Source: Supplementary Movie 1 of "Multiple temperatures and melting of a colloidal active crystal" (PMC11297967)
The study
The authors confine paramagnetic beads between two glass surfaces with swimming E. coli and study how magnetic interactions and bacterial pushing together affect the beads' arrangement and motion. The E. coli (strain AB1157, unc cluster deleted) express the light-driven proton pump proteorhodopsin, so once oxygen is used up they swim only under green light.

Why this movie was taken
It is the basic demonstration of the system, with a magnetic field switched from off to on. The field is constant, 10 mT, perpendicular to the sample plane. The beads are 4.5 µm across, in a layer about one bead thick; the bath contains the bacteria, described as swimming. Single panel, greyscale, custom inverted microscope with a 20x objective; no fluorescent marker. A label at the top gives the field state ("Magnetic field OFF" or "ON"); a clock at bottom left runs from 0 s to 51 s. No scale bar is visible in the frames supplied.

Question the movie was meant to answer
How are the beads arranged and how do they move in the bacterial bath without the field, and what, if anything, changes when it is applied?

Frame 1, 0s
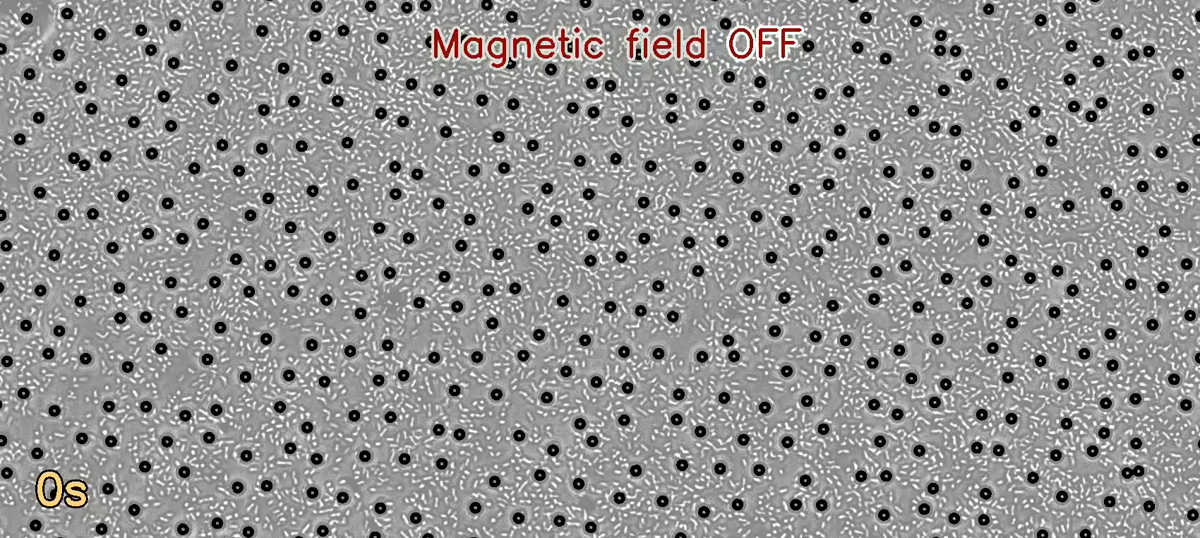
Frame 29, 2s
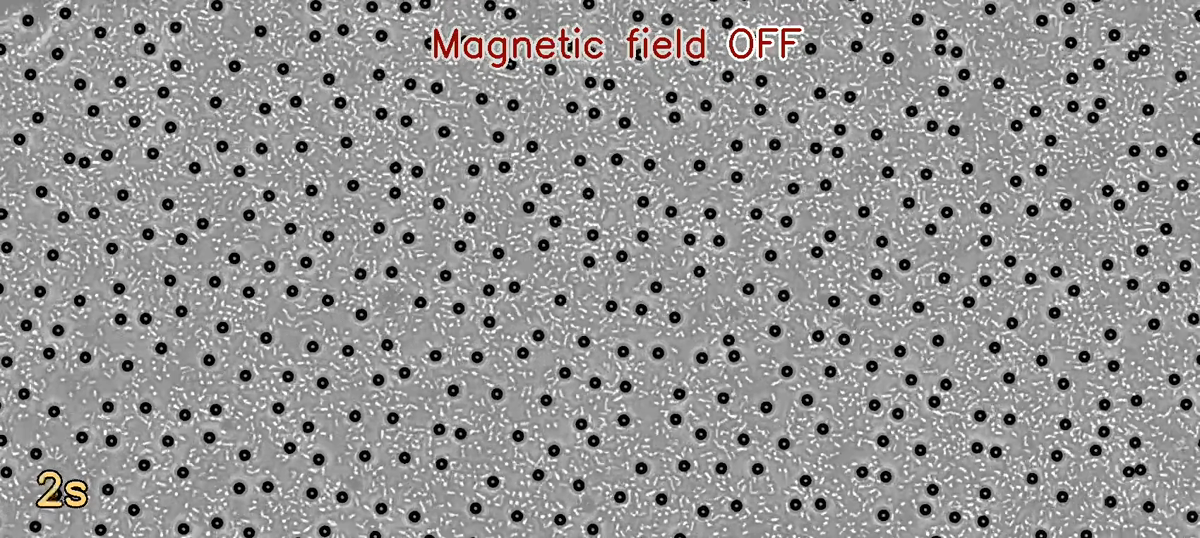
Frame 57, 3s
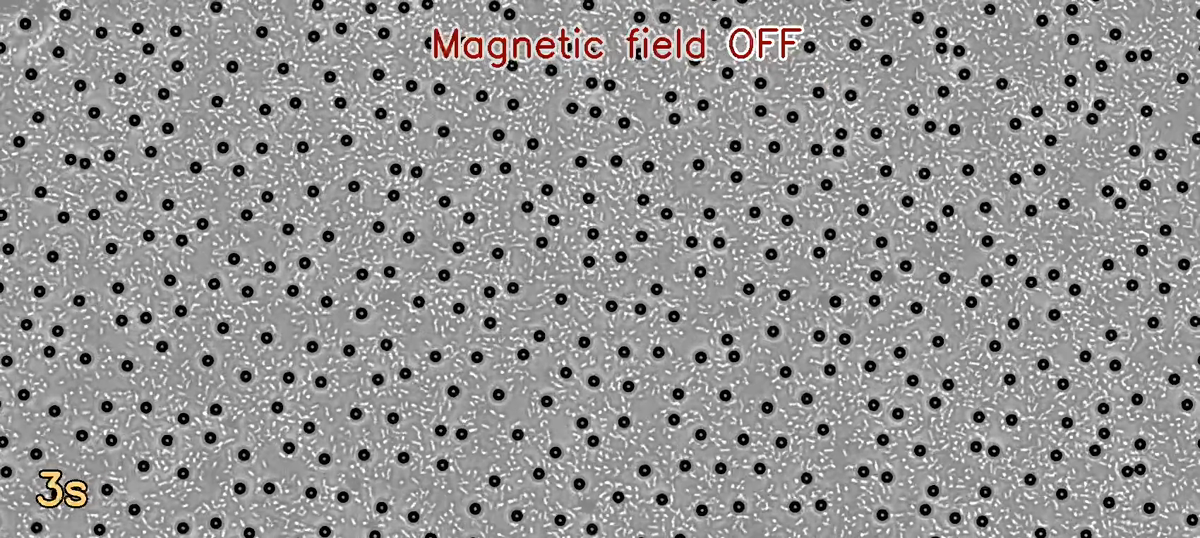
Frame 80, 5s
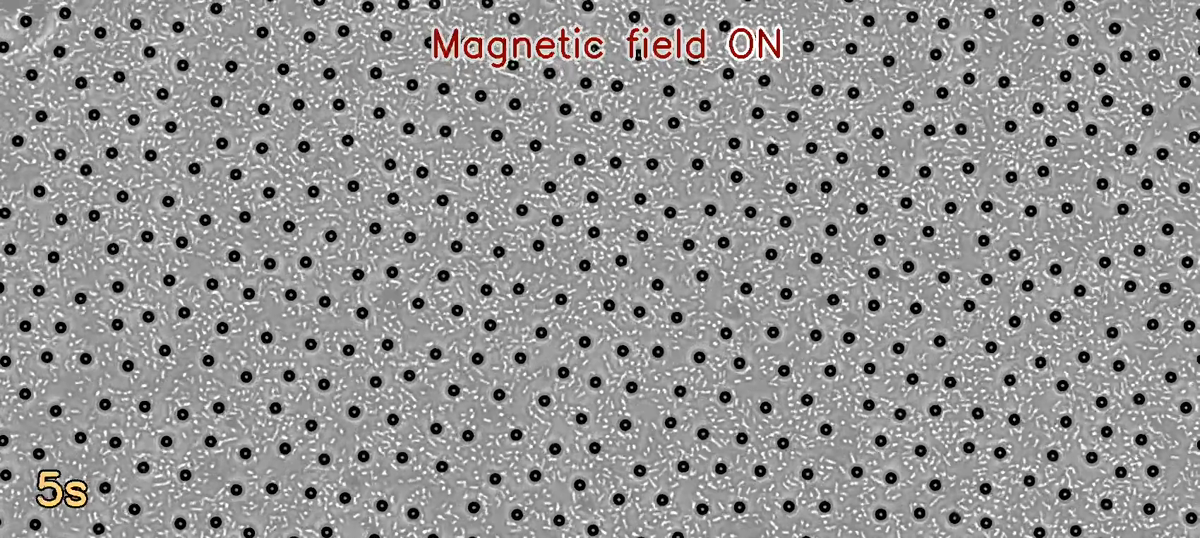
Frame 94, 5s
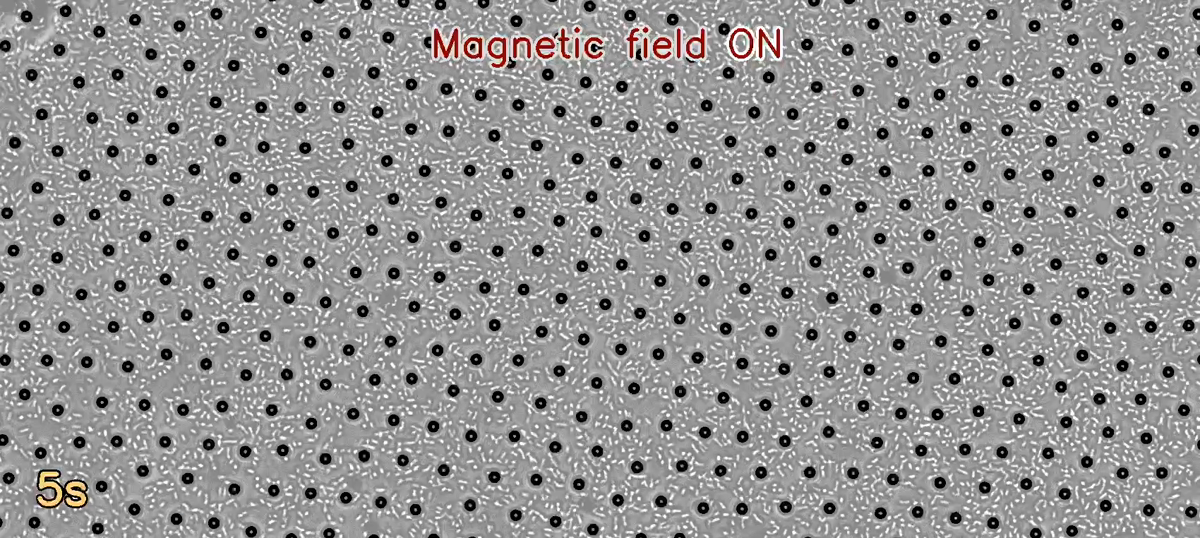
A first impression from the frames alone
Two neighbouring beads appear pinned to the glass for the whole movie. Seen by eye in the close-ups: both beads stay at the same place to within about a tenth of a diameter in every panel from 0 to 51 s, before and after switch-on. Free beads around them jitter by 0.1 to 0.3 diameters and move by up to more than a diameter during spreading. When the field comes on, the left bead of the tight group holds still while its two partners are driven away, so this separation is one-sided. That qualifies the earlier note, which said partners move in opposite directions. Established: beads can adhere to glass, and single-layer confinement gives them two surfaces to stick to. Inference: these beads are stuck. They are therefore quenched defects in what has been treated as a free active crystal, and they slightly lower any displacement average that includes them.

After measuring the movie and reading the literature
A few beads stay put under the field
In one movie, nine of 362 tracked magnetic beads, including the two pointed out, barely move once the field is on while their neighbours keep jiggling, probably because they stick weakly to the glass; with the field off the two are not clearly still.

The two beads are real and unusually still once the field is on, but they were not shown to be pinned for the whole movie. With the field off, B fluctuates like a median bead and A is inside the free range except at its lower edge on short times.

I tracked 362 beads after removing label and clock detections. After switch-on, the left member of the tight group (A) and its lower-left neighbour (B) have lag-1 squared displacements of 0.004 and 0.005 px2, against a free median of 0.042; none of 353 free beads is lower. They belong to a group of nine of 362, ten by another cut. During spreading A moves 0.4 px while its partners move 17 and 23.5 px, so that separation is one-sided, as the reader said.

Before the field the nine move somewhat less over 3.5 s than free beads, but within their range. Afterwards jitter is lower in nine of nine, though three ratios are not outside the free spread. The change falls near switch-on in four of nine, elsewhere in five, and for one of those the fitted change is a rise. A field effect on the hold is therefore possible but not shown; there is one switch-on and no switch-off.

Weak adhesion to glass is the simplest reading, with wedging in a tight gap the main rival. The cell is a Tween-coated gap pressed to about one bead diameter, and microspheres are known to pin on glass (PMC5691049). Stillness is seen; contact and cause are inferred. Caging by the lattice does not explain it, because other caged beads move much more. Two of the nine moved 2.6-2.7 px after switch-on, so the hold is not rigid in all.

The consequences are small. A and B sit on six-neighbour sites with psi6 of 0.97 and 0.88, so they are not topological defects, and removing all nine raises displacement averages by about 2%. The same test finds no held bead among 1,175 tracks in Movies 2, 3 and 4. Crystals used for measurement were equilibrated for about an hour, so nothing here shows that the paper's results are affected.

The parts of the paper read and the Supplementary Information text do not mention stuck beads, and the stills in Fig. 1b cannot show them. This is an ordinary experimental imperfection, useful as a caution when tracking this movie.

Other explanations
1. Ordinary caged beads: under 3%. Medians for free beads under the same field are several times higher.
2. Wedging where the gap is tight, without adhesion: about 20%. Fits a gap near one bead diameter, and 5 of 9 lie within about 50 px of the frame edge (positions). Appearance of the nine largely overlaps free beads, though bead 367 is darker, and does not decide.
3. Codec freezing or overlay: under 3% for A and B. Overlay was a real trap (most of the stillest raw tracks were label text) and was removed; A and B are visible beads. Codec refreshes do hide some small motion.
4. For the drop in jitter only: field effect versus progressive sticking or settling of the gap. Change-points are at frames 62-70 for 4 of 9 (field on about frame 60), at 28 for one and 93-137 for four; for bead 370 the fitted change, at 136, is a rise. The group best fit is frame 83. Not decided.

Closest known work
PMC5691049 (opened, passages around 'pinned') is the nearest: 5-10 um polystyrene microspheres pin to glass on contact, adhesion forces quoted as 1-100 nN. Same: micron-scale beads held by glass. Different: deliberate, under flow, non-magnetic, no bacteria. Left as new: only that 9 of 362 beads are held in this movie, and that their jitter is lower after the field comes on.
PMC4513344 (listing only): simulations or theory of glass formers with randomly pinned particles; a related idea, not opened.
PMC5491521 (abstract only): bacteria on glass show confined Brownian motion through detaching and re-attaching tethers, and adhesion hardens within minutes. Same: tethered wobble. Different: bacteria.
PMC12895231 (abstract; one keyword search without match): superparamagnetic beads have weak anisotropy and align with a field. A possible mechanism only.

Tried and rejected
Lowest-motion raw tracks: mostly overlay text, removed.
Effect on neighbours: median SD 1.56 px within 52 px of a held bead, the lowest of five distance bins but close to the farthest (1.59 px), so no trend.
Different look (height or focus) of held beads: not decisive.
Held beads as topological defects: not for A and B. Some others have low psi6 (bead 38, interior, 0.46, 1st percentile) but still six neighbours; values at the frame edge are unreliable.
Gradual decline of jitter before the field: slope -0.002 in log squared step per frame, small.
Other one-sided separations: among 12 pairs closer than 21 px the smaller-to-larger move ratio has median 0.80, lowest 0.33.
Not done: a noise floor from a truly static object, and a field-off/on cycle.

